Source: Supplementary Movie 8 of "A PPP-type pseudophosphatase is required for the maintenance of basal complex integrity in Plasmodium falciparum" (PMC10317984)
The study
The authors work on the malaria parasite P. falciparum growing in human red blood cells. In its schizont stage one parent forms dozens of daughter cells at once. The basal complex is a ring at the leading edge of each forming daughter. They tag basal complex proteins and follow them by fixed and live microscopy.

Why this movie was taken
It is an additional replicate following two basal complex proteins in one living, older schizont, about 46 h after invasion when imaging starts. PfCINCH is fused to mNeonGreen (green) and PfPPP8 to mCherry (magenta); no knockdown is described. It is a 3D rendering of confocal stacks taken every 20 min. Three panels, left to right: both channels overlaid (overlap looks white), green alone, magenta alone. Each panel has a small time stamp at top right and a scale bar at bottom right, both too small to read reliably. There are many more video frames than expected time points, so one video frame is not one 20 min step.

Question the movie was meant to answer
How do the shape of the basal complex and the signal of each of the two proteins behave over time in an older schizont?

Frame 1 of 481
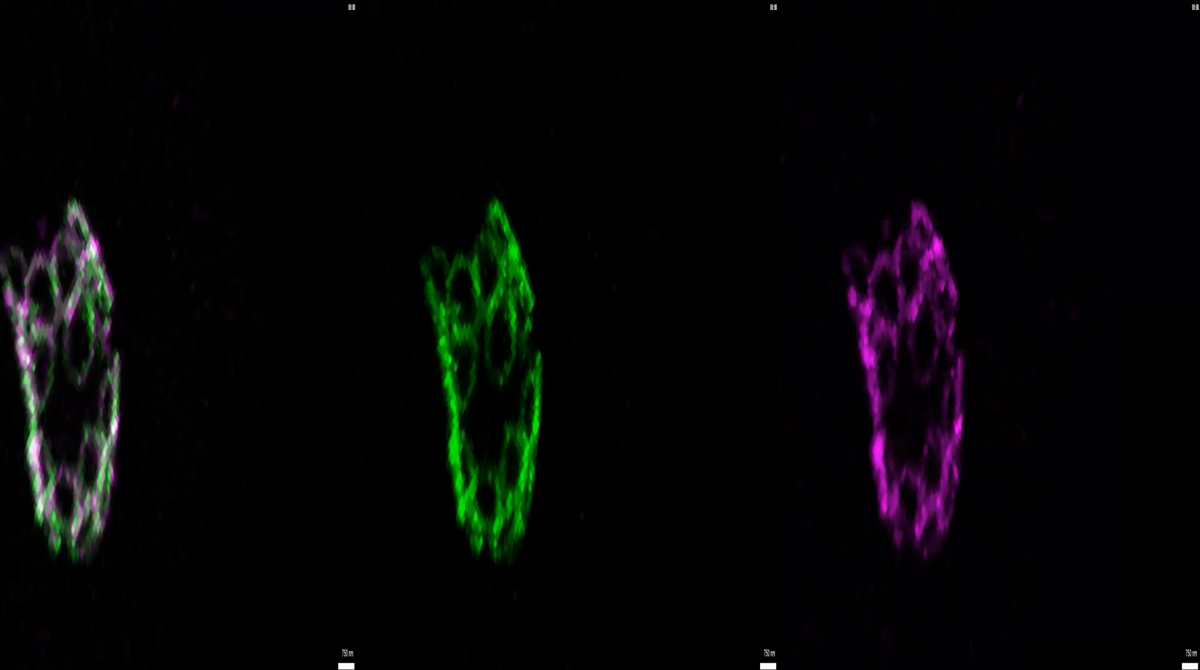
This late schizont is partway through segmentation, when one multinucleate parasite packages its nuclei into dozens of merozoites inside a single red cell. From work on other schizonts, each daughter is built from its apical end by an inner membrane complex, a flattened membrane scaffold growing under the plasma membrane. The basal complex rides its leading edge: it starts as a small ring, widens as the daughter grows, then narrows toward the basal end, where the daughter is finally cut from the residual body. PfCINCH and PfPPP8 both mark this ring here, so the movie can test whether they stay together as it changes shape, or whether one is gained or lost first.

At the start, the basal complexes are wide, open rings, so the daughters are probably near their greatest girth and still broadly joined to the shared cytoplasm. Neighbouring rings crowd together into a mesh around the schizont's periphery, some seen face-on and others edge-on, leaving a largely unlabelled interior. PfCINCH and PfPPP8 overlap along most ring outlines, though their balance varies locally, with PfPPP8 looking patchier. Both proteins are therefore present on the expanded rings. A single time point cannot show whether these are still widening or about to contract.

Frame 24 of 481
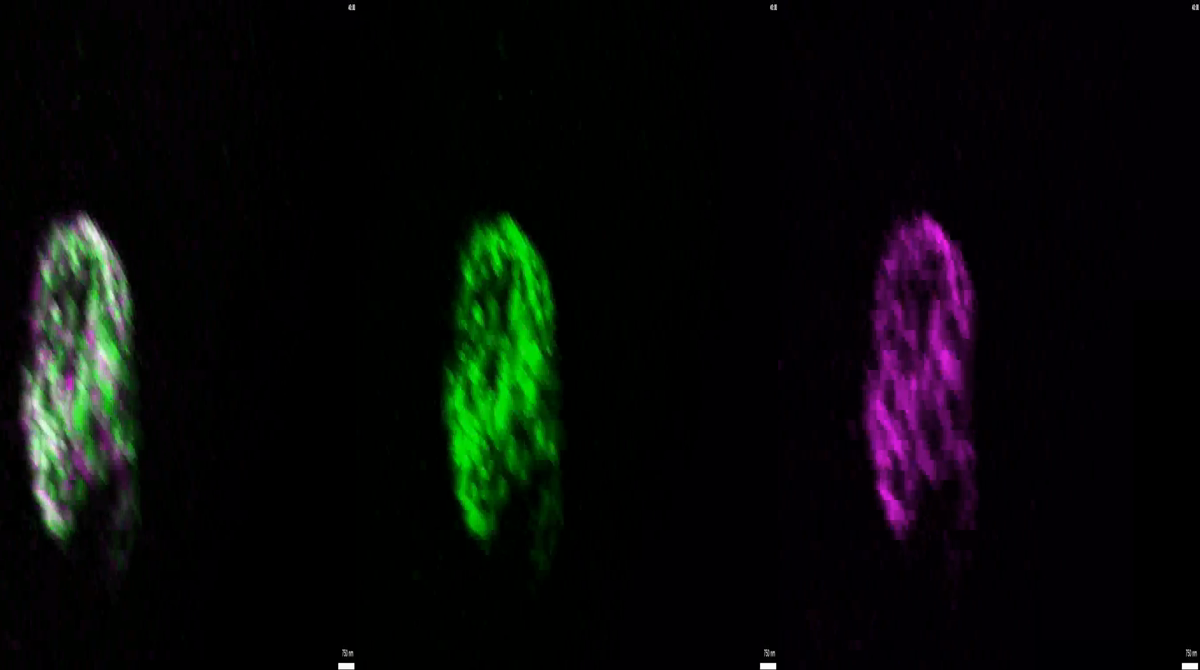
The schizont still carries both proteins on its basal complexes through the first 40 min, and nothing here shows convincingly that the rings have begun to contract. Open ring outlines remain recognisable for most of the interval, while the network slowly gives way to slanted, overlapping streaks. Those streaks run in parallel across the whole parasite, which suggests that the rendered volume is turning and showing its poorer axial resolution, so smaller-looking openings cannot be read as narrowing. Turning is not the whole story: the layout also shifts in two abrupt steps, each a new 20 min time point, and the open ring near the schizont's lower end is lost in the second. Daughters or the whole parasite therefore probably moved or tilted between time points, but I cannot separate that from the unfavourable view.

PfCINCH and PfPPP8 persist together along most strands, with local patches where one outweighs the other, so neither has visibly left the complex. The changed view also qualifies my earlier "largely unlabelled interior": rings now overlie much of it, as expected for daughters packed around a three-dimensional parasite.

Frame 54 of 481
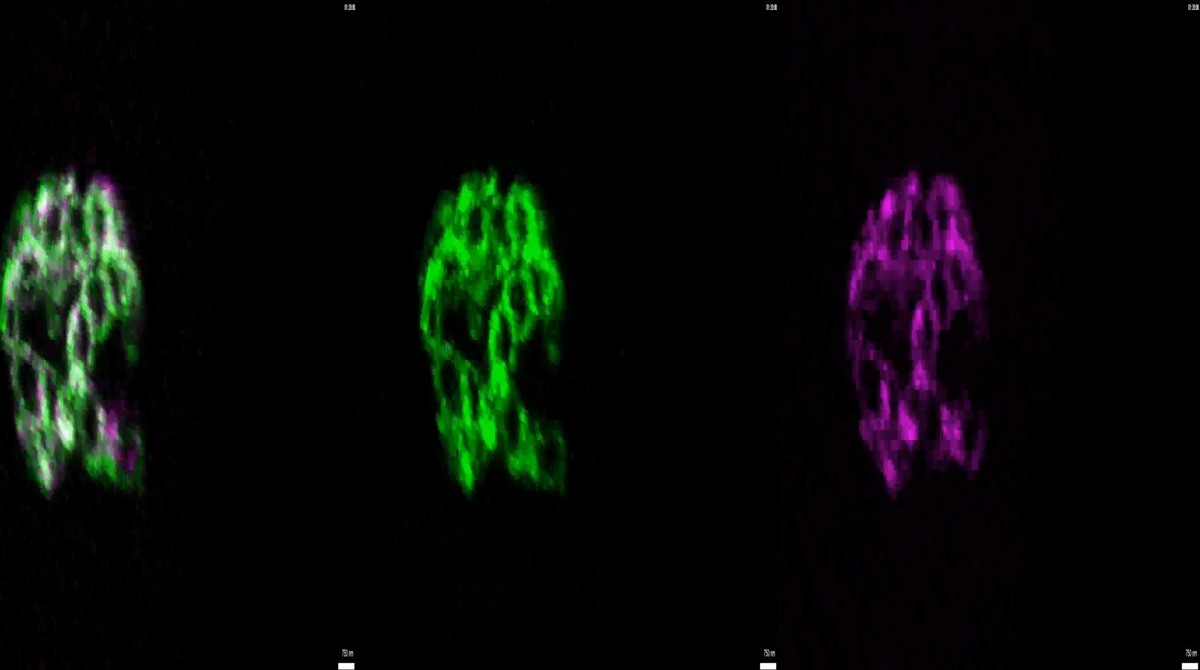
The basal complexes are still open rings at 1 h 20 min, so the daughters have probably not begun their final narrowing. The slanted streaks resolve into separate loops during a long smooth turn of the rendered volume, which supports the earlier reading that viewing angle had merged them. The last change is different. The strand running down the middle of the schizont stays slender throughout that turn, then opens into a narrow, elongated loop in one abrupt step, when a new oblique strand also crosses the central gap. That step is a new time point, so a ring or the whole parasite moved or tilted within 20 min, and the view alone does not explain it. Neither this opening nor the rings' oval shapes can be read as expansion or constriction.

PfCINCH and PfPPP8 trace the same major loops and their junctions, including that central ring, so both remain in the complex. Small patches richer in PfPPP8, notably near the lower edge, may reflect uneven composition or slight motion between channel exposures. The gaps between rings are probably daughter bodies and shared cytoplasm, perhaps including the digestive vacuole, but none of these is labelled.

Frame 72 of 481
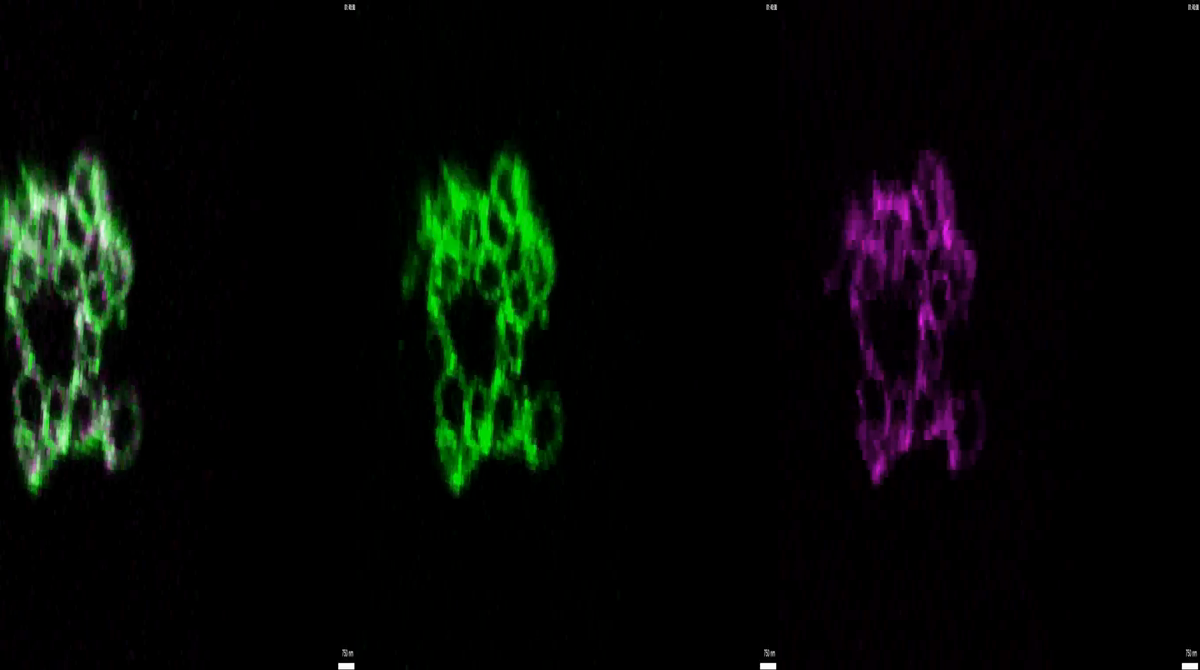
The daughters' basal complexes rearrange relative to one another late in this interval but remain open rings, so there is still no clear sign of the final narrowing. The network first only turns slightly, then its layout changes abruptly between closely spaced frames. This is probably a step to a new time point, so what looks sudden may have taken up to 20 min. Afterwards the oblique strand across the central gap is no longer evident, and rounder loops line the schizont's lower end. Daughters shifting or tilting, or the whole parasite moving, could explain this; the rounder outlines alone do not show a change in ring diameter.

PfCINCH and PfPPP8 still share most outlines. The PfPPP8-rich patch near the lower edge largely gives way to overlap, making motion between channel exposures a likelier explanation than a stable difference in composition. The outermost ring there, however, remains fainter in PfPPP8. The larger central gap fits unlabelled residual cytoplasm or the digestive vacuole, but neither is marked.

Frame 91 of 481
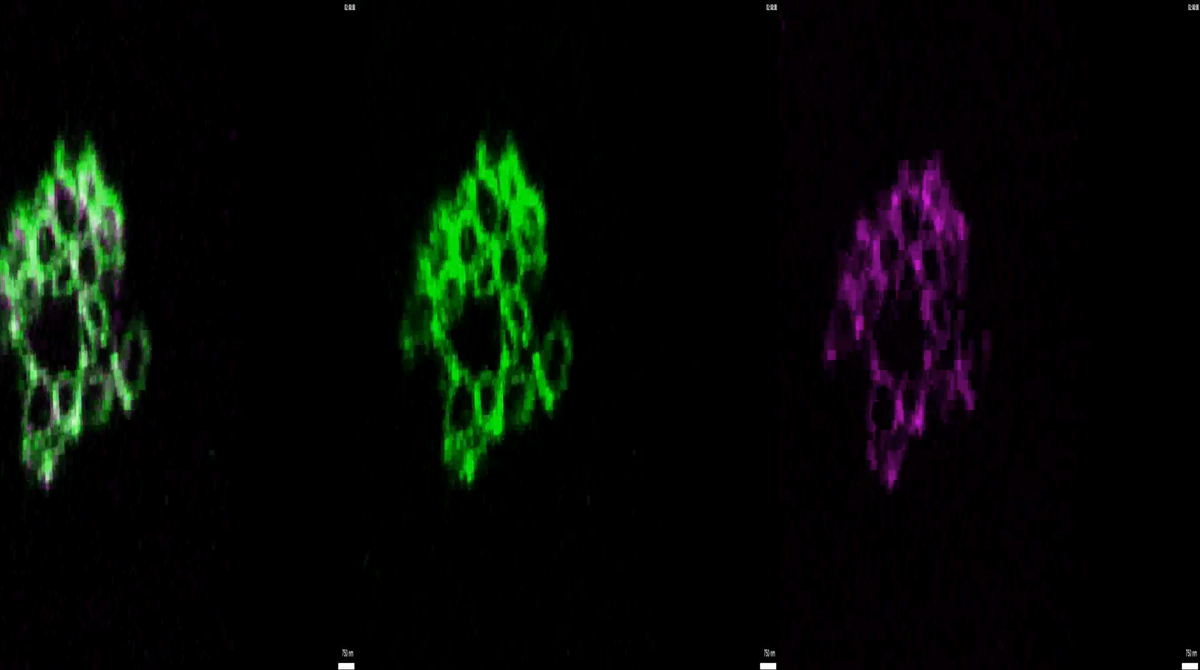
The daughters shift again relative to one another, but their basal complexes stay open, so final narrowing is still not evident. The ring network only turns slightly for most of the interval, then changes layout in one jump. This second abrupt change supports the idea that each jump is a new time point, with up to 20 min of movement compressed into it. The outermost ring near the lower end now sits higher beside the schizont, and the central gap is shorter and rounder. Daughters settling around a shared residual centre could do this, as could the whole parasite tilting. Rings beside the gap keep clear openings, so the shorter gap does not itself show constriction.

PfCINCH and PfPPP8 still share most rings, but PfCINCH now dominates more of the upper cluster, and PfPPP8 is barely detectable on much of the outermost ring. This could be early PfPPP8 loss, but bleaching, depth or orientation could also explain one weaker time point.

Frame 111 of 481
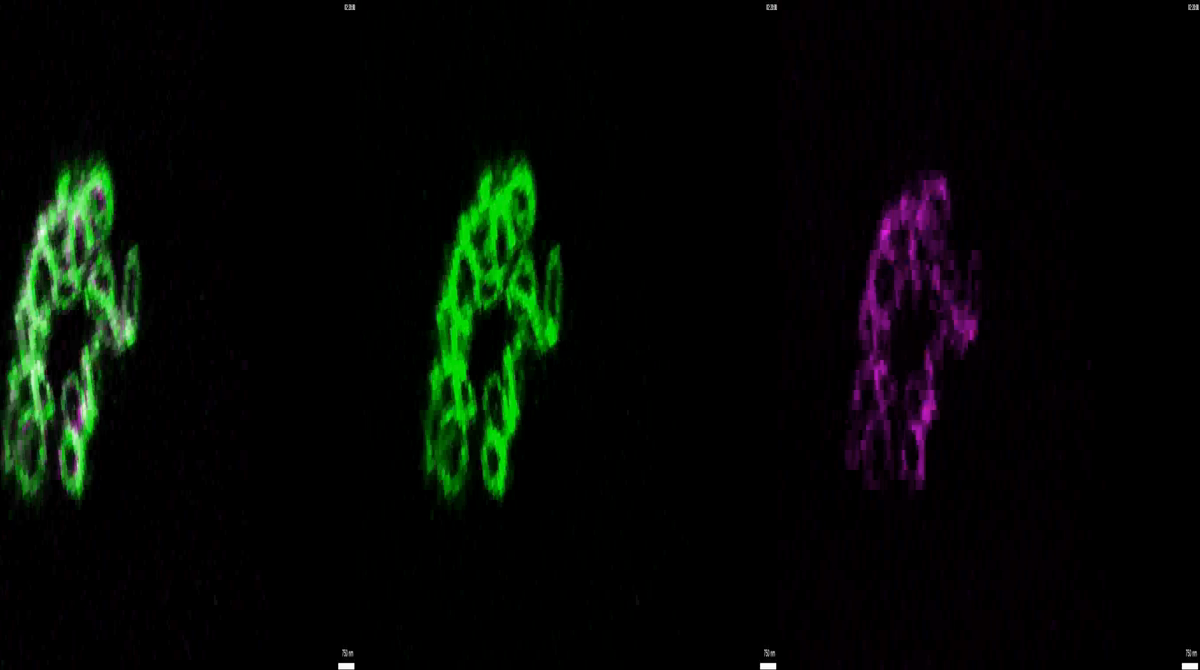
The daughters rearrange again in a single step after showing only slight turning, and their basal complexes remain open, so final narrowing is still not evident. This step is the 2 h 20 min time point, so it again compresses up to 20 min of movement. In it, the tangle of rings at the lower end becomes separate loops on either side of a cleft, and the central gap lengthens toward that cleft. Daughters could be shifting around the shared residual centre, but whole-parasite rotation would look similar. The outermost ring moves higher and becomes slender while keeping roughly its length, as expected if it tilts edge-on rather than constricts.

PfCINCH and PfPPP8 still share most rings. PfPPP8 remains faint on the outermost ring, while the upper cluster looks less uniformly PfCINCH-dominated, so the local imbalance seen last time was partly a matter of view. Across the whole array, however, PfPPP8 falls by about another tenth while total PfCINCH signal holds steady, continuing a slow decline over the last hour. That could be gradual loss or modest bleaching. Some lower rings are dim in both proteins, so depth or orientation is likelier there than selective loss.

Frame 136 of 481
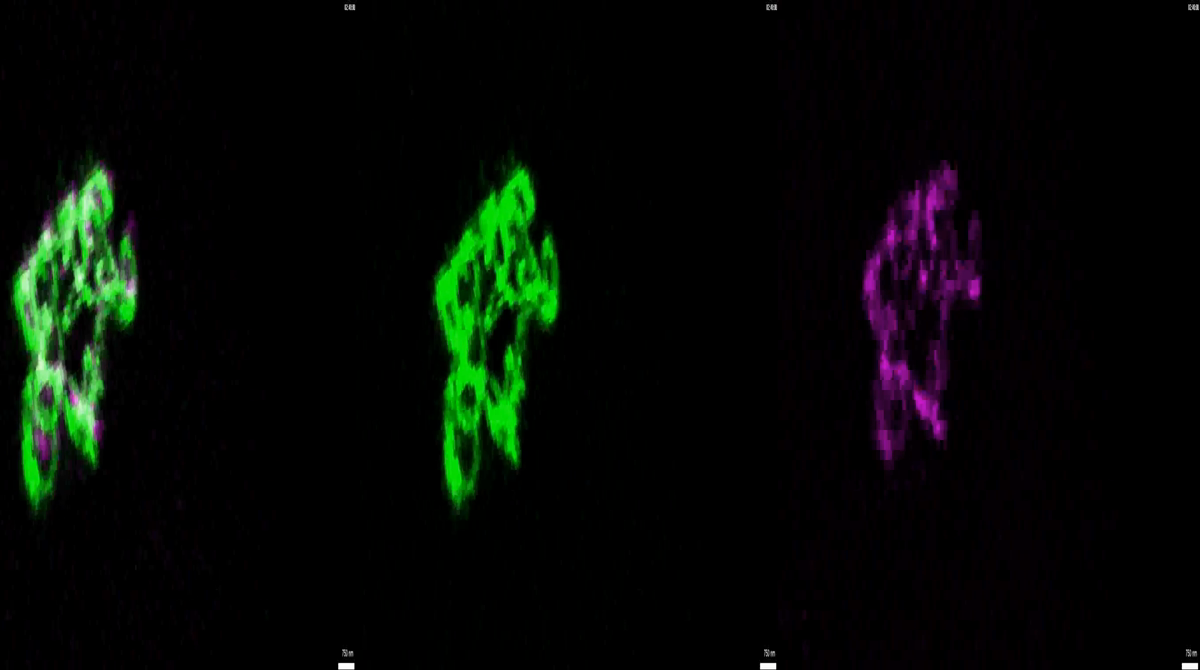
The daughters shift again in one abrupt step after a long stretch of only slight turning, fitting another 20 min time point. Their rings now crowd more tightly: the central gap shrinks, the two lower loops beside the cleft become a wedge with little visible opening, and small holes appear between the gap and the outermost ring. This could be the first narrowing of some basal complexes, but tilting and overlap would look similar, and the long loop at the lower end is still clearly open. Coordinated constriction is therefore not established.

PfCINCH looks thicker and more continuous, whereas PfPPP8 is patchier, with little at the tip of that loop. PfPPP8 also lies slightly beside PfCINCH in several places, including beyond the top of the outermost ring, so parasite movement between channel exposures probably explains much of the mismatch. PfPPP8 remains detectable on the outermost ring and bright near its base, which argues against complete loss there; modest loss or bleaching remains possible.

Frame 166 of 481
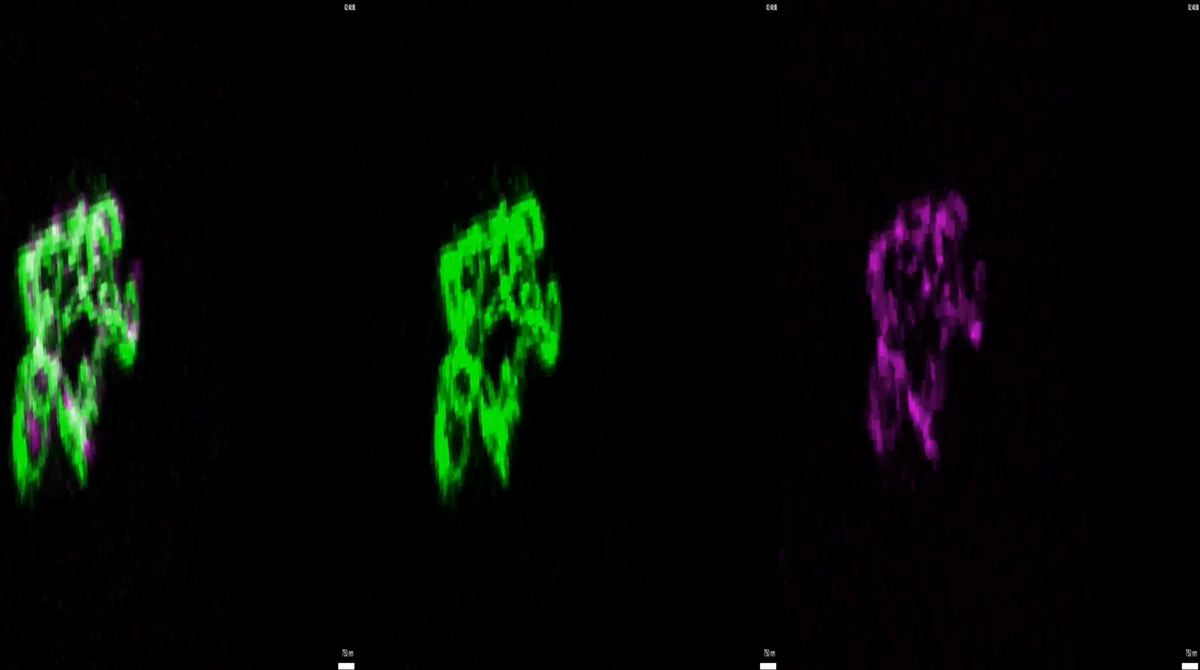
The basal complexes show no visible biological change here: the daughters keep the same neighbours, the long lower loop stays open, and neither protein is gained or lost. The whole ring network turns smoothly, with no abrupt rearrangement, so this is a single time point, 2 h 40 min into imaging, seen from a changing angle.

The turn separates some crowded strands in the upper cluster and slims the lower loop without changing how the rings connect, so apparent ring width still depends on view. The wedge beside the cleft stays nearly closed, leaving early narrowing there possible but unproven. PfPPP8 keeps the same offsets from PfCINCH, inside the lower loop and beyond the outermost ring's upper end. That is compatible with parasite movement between channel exposures, but a real local difference is not excluded.

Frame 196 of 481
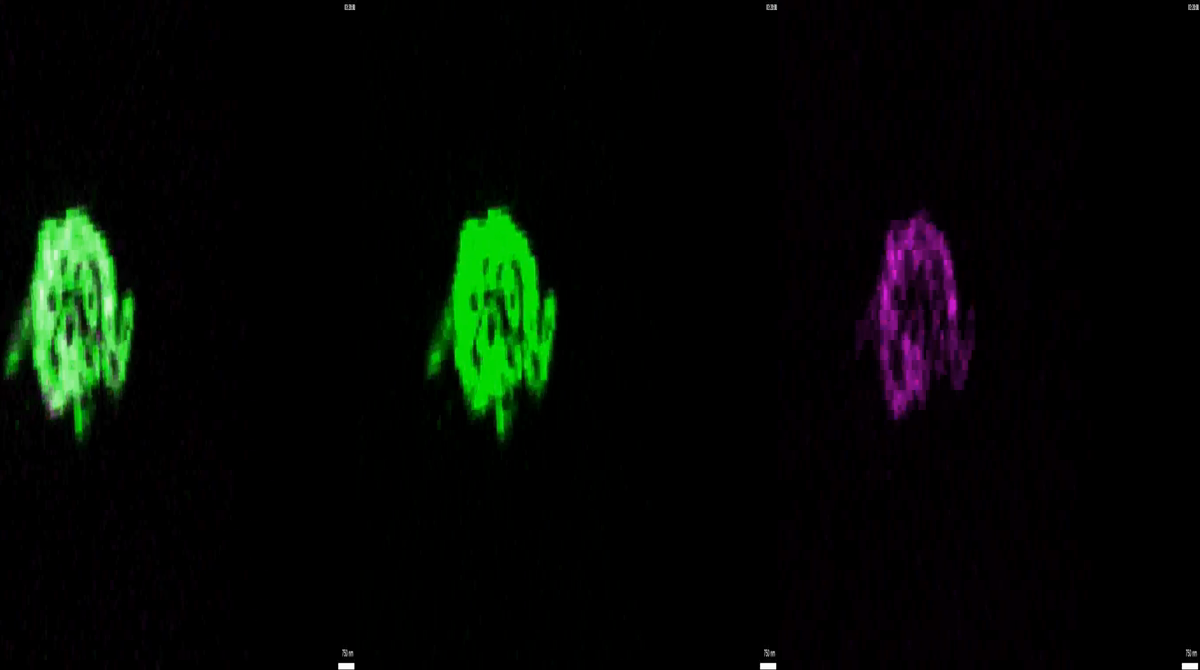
The basal complexes are drawn into a more compact array in two abrupt steps, making this the strongest hint so far that some rings are narrowing. The first step replaces the long, open lower loop and its cleft with crowded strands ending in one tapered tip, and the array's projected area drops by about a sixth. After a stretch of only slight turning, the second shortens and rounds the array, leaving small, narrow openings inside a thick band. The steps are the 3 h and 3 h 20 min time points, so this took at most 40 min. Constriction would shrink the openings and concentrate ring protein, but whole-parasite tilting and overlapping rings could do the same, so neither coordinated contraction nor daughter separation is established.

PfCINCH becomes dense and almost continuous. PfPPP8's offsets largely disappear at the first step, supporting motion between channel exposures as their cause, and its signal holds or rises slightly there. At the second, PfPPP8 drops by about a sixth, most visibly on the outer strands, while PfCINCH does not, yet it remains on the main rings. Its steadiness over the preceding 40 min makes simple bleaching a less natural explanation than early selective loss, but one step cannot decide.

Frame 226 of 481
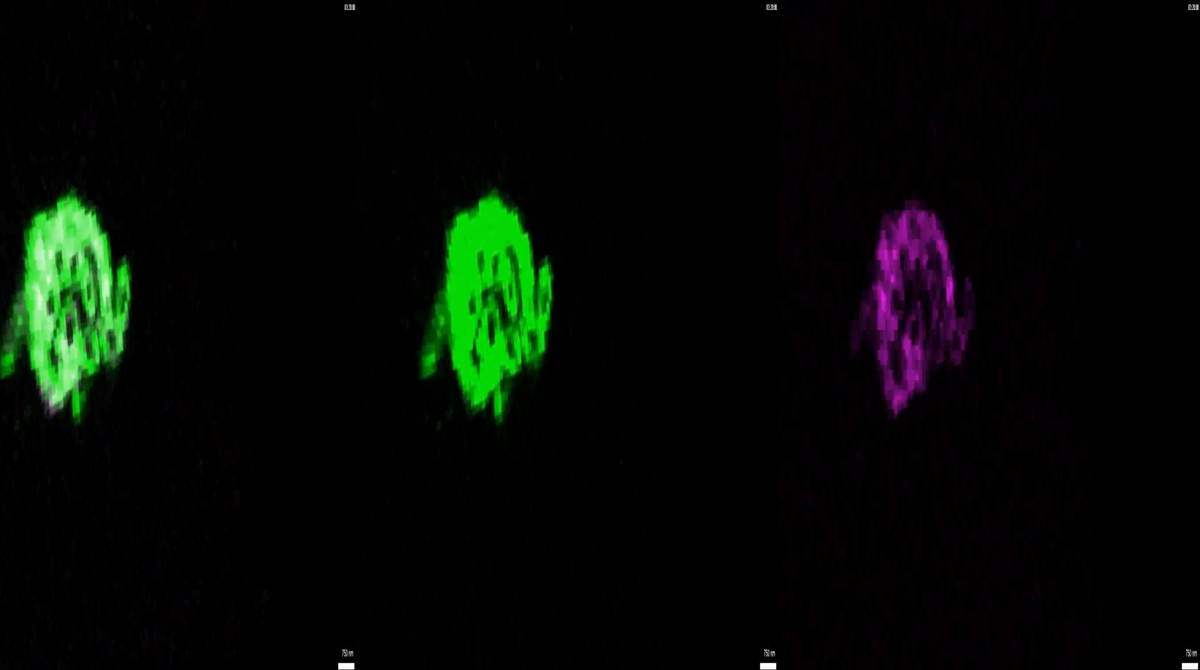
The basal complexes show no new biological change here. The compact ring array turns smoothly with no abrupt step, so this is probably still one time point, and the ring connections, small openings and slender outer loop all persist. Contraction therefore neither advances nor reverses.

The slight turn does test the last note's hint of narrowing. PfCINCH is so bright that it fills in as a nearly flat band, whereas PfPPP8 still outlines separate loops with clearer openings, including one near the lower tip. Some of the apparent PfCINCH thickening may thus be display saturation, and I would now weaken that evidence for constriction.

PfPPP8 stays faint on the outer loop and side strand, and is barely detectable on the thin strand below, while PfCINCH marks all three. That makes a momentary viewing effect less likely, but this small turn cannot separate early PfPPP8 loss from bleaching or weak signal. A little PfPPP8 also extends beyond PfCINCH at the lower tip, so some offset between the proteins remains.

